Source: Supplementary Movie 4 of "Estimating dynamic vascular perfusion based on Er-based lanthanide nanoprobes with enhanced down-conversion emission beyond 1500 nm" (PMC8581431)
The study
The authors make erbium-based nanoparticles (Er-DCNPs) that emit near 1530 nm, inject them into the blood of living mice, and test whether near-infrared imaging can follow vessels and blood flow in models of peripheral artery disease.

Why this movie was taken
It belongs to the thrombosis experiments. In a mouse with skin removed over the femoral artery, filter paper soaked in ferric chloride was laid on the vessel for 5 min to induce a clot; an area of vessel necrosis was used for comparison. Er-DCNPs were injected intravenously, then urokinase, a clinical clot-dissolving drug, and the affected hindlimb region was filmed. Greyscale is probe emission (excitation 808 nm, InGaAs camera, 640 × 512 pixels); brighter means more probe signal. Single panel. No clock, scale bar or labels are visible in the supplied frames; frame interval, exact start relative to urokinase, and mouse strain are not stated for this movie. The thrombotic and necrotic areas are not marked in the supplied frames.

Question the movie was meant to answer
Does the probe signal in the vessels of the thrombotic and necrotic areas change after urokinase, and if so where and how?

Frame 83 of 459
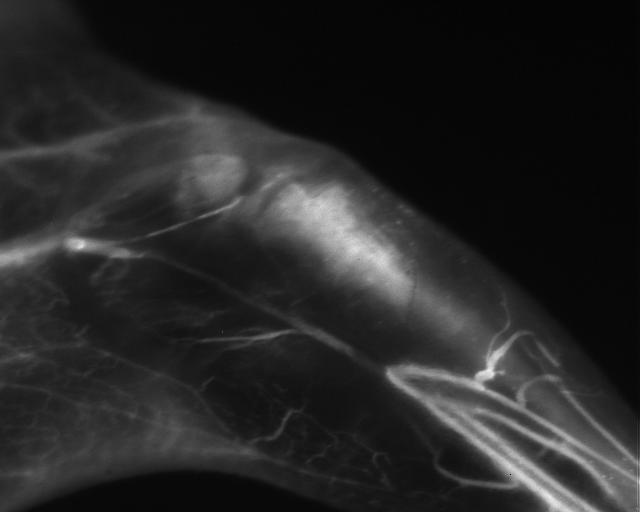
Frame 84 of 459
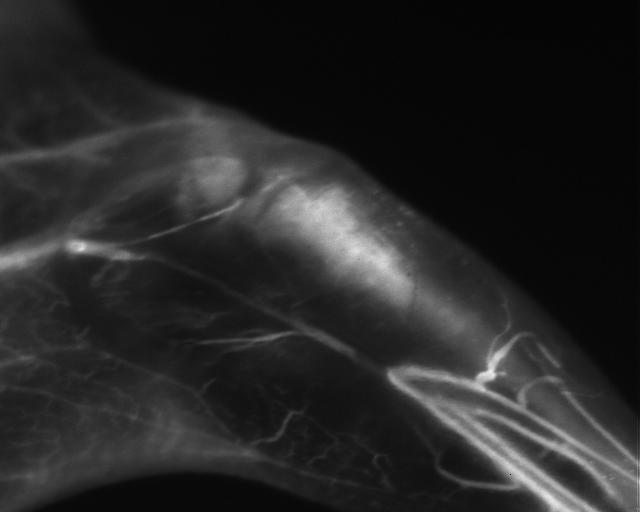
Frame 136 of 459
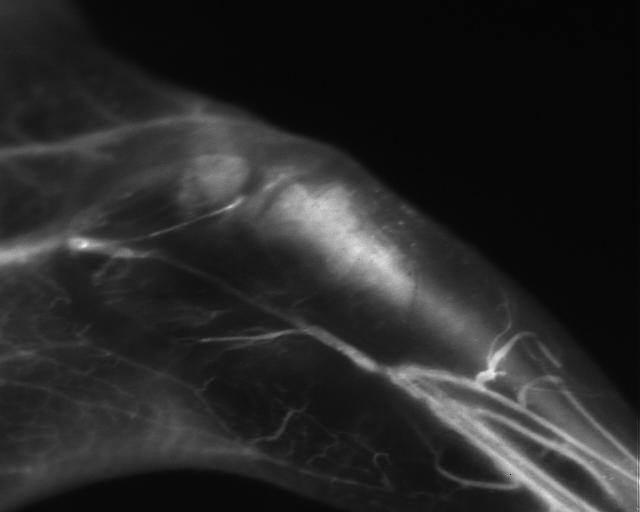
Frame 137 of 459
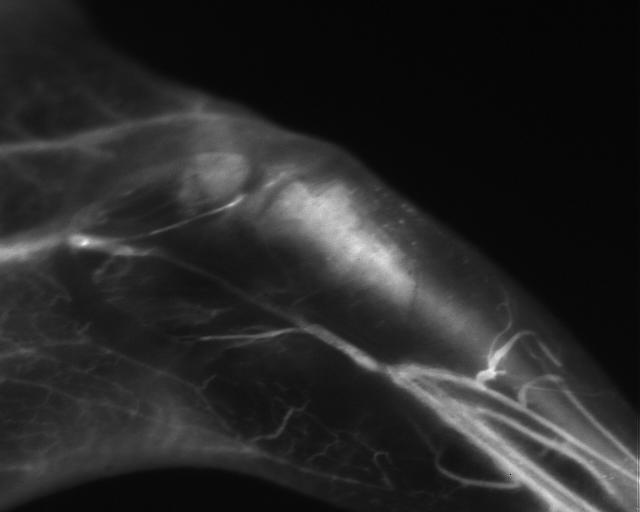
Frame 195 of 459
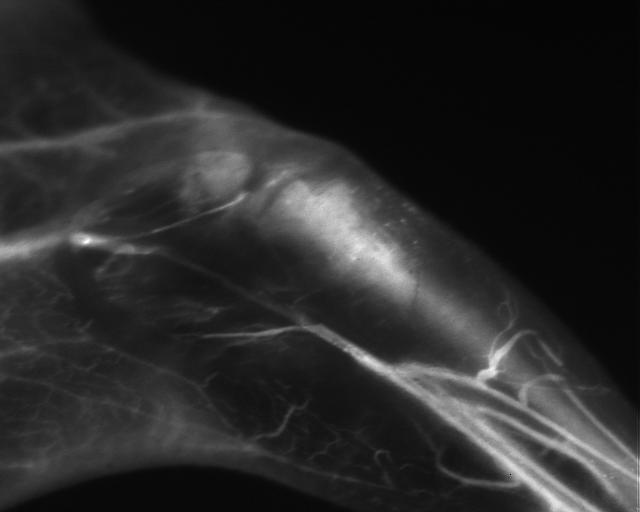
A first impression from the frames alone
A muscle side branch refills the main vessel toward the foot while the direct route past the stub stays faint. Seen: the vessel brightens first at the muscle-branch junction. A filled tip then extends toward the foot (about frames 79–118), narrows the dim gap, joins the distal network by about frame 136 and becomes a continuous channel by about frame 195. The thin stretch between stub and junction never brightens to match. Inference: blood bypasses the suspected block through muscle and enters the patent vessel below it, or, if this is a vein, drains backwards. This is the largest vascular change in the movie and the best candidate for a urokinase-related change, but ordinary probe arrival explains it as well. The slowing tip suggests low driving pressure against a standing blood column.

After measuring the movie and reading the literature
Side branch, not main trunk, refills leg vessel
In one mouse leg filmed after a clot-dissolving drug, the vessel segment that the authors describe as clearing of clot was filled from a small side branch, pushing dark unlabelled blood toward the foot, while the direct upstream stretch stayed dim; what started this is untested.

When a leg vessel is blocked, blood can reach the open vessel beyond the block through muscle side branches. This movie, one event in one limb, appears to show that, although the paper presents it as a clot dissolving under urokinase. No vehicle limb, branch ligation or artery/vein label is available, so the cause is untested.

The first reader's description holds. The muscle branch lights first, its front moving to the junction at frames 52-73. The main vessel then fills from the junction toward the foot, reaching the bend at about frame 144. The front slows from about 2.3 to 0.7 pixels per frame although late vessel width is nearly constant. The thin direct stretch changes only from 29.7 to 31.7 grey levels while the segment below rises about five-fold.

What the gap contained can be tested. While the front advances, dark streaks move away from the bend into the lower limb of the hairpin. All three boxes there darken and recover, and none of eight boxes on other distal vessels does. The dim gap was therefore largely movable unlabelled blood, not a fixed plug.

Whether flow began during the movie is less sure. With fixed thresholds the bright edge at the bend creeps toward the body until about frame 51 and then turns back. With thresholds relative to local brightness the creep disappears. Several distal vessels were still brightening, so late arrival of probe along a steadily flowing side route remains possible; the delayed onset of the dip speaks against it but does not exclude it. A limb drift of 3-4 pixels begins at about frame 47. Lysis upstream, movement and release of spasm all remain open. Low driving pressure is plausible but untested.

The paper plots the same brightening (Fig 5C-D, S14) and ascribes it to fibrin breakdown, with the direct 'necrotic' stretch as flat comparison. Its panels show the advancing tip, but the text does not mention branch, direction or displaced blood. Its schematic leaves the upstream segment blocked, which fits a side route. Branch refill appears in 0 of 3 other movies opened, none an equivalent test; movie 7 has another slow front, from the foot end without urokinase.

Collateral refill is well known: gracilis collaterals joining the saphenous artery (PMC4999312) and flow fronts in clipped limbs (PMC7303218). What is left as new is this case, and its warning that signal or line width at one place need not measure clot size. A vehicle control and tying the branch would decide urokinase's part.

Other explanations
Rivals 1-4 concern different questions and overlap.
1. Urokinase dissolves a clot in the gap itself (the authors' reading), about 10% as full explanation. For: authors report n = 3 after drug. Against: filling from upstream only, dark fluid displaced downstream. Lysis at an unseen upstream site may still have released the flow, about 30%.
2. Probe reaches a side route late, with steady flow and no change during the movie, about 30% (raised). For: stub, mean signal and several distal vessels still rising; edge reversal is threshold-dependent. Against: the lower limb dips only from about frame 66-78, whereas steady dark inflow should dilute it from the start. This rival keeps the branch route.
3. Limb movement or release of spasm started the flow, about 30%. For: drift from about frame 47. Against: branch flow persists after the limb settles. Not decidable here.
4. Retrograde filling of a blocked vein, about 50%, versus arterial collateral; same pixels predicted. Gracilis anatomy suits artery; wide calibre and unmixed streaks suit vein.
5. Registration, focus or splice artefact for the front and dip, under 3%: neighbours do not show it.

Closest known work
Nearest: PMC4999312 (opened, passages): two stereotyped gracilis collaterals join the proximal caudal femoral artery to the saphenous artery; flow through them is enhanced after femoral ligation. Same principle and possibly same anatomy; not a live front, not thrombolysis.
PMC8581431 (source, opened): same movie and brightening; read as local lysis.
PMC7303218 (opened, passages): NIR-II flow fronts in clipped mouse hindlimb and FeCl3 carotid after rt-PA, timed as recovery; no branch refill in the passages read.
PMC11136571 (opened, passages): NIR-II thrombolysis in vein; visible collaterals ligated when making the model.
PMC2626246, PMC6118158 (search only): ICG perfusion kinetics; reversed flow in collateral segments after ligation.
Left as new: one live case in which a signal reported as local thrombolysis is side-branch filling with displacement of unlabelled blood.

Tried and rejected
First movie 7 path missed the vessel, redrawn; its automatic half-rise times are unreliable because of a bright moving speck, so only the picture is used.
Thin-route numbers after about frame 368 rejected for poor registration.
Flow reversal at the bend: downgraded to provisional, since fixed thresholds show it (3 of 3) and relative thresholds do not (3 of 3 against). The relative edge may follow the gap side and not the bend, which I did not resolve.
My earlier argument that the whole distal network was already full of probe at frame 1 is withdrawn.
Streak lags before frame 66 inconsistent, not used. Artery versus vein unsettled.

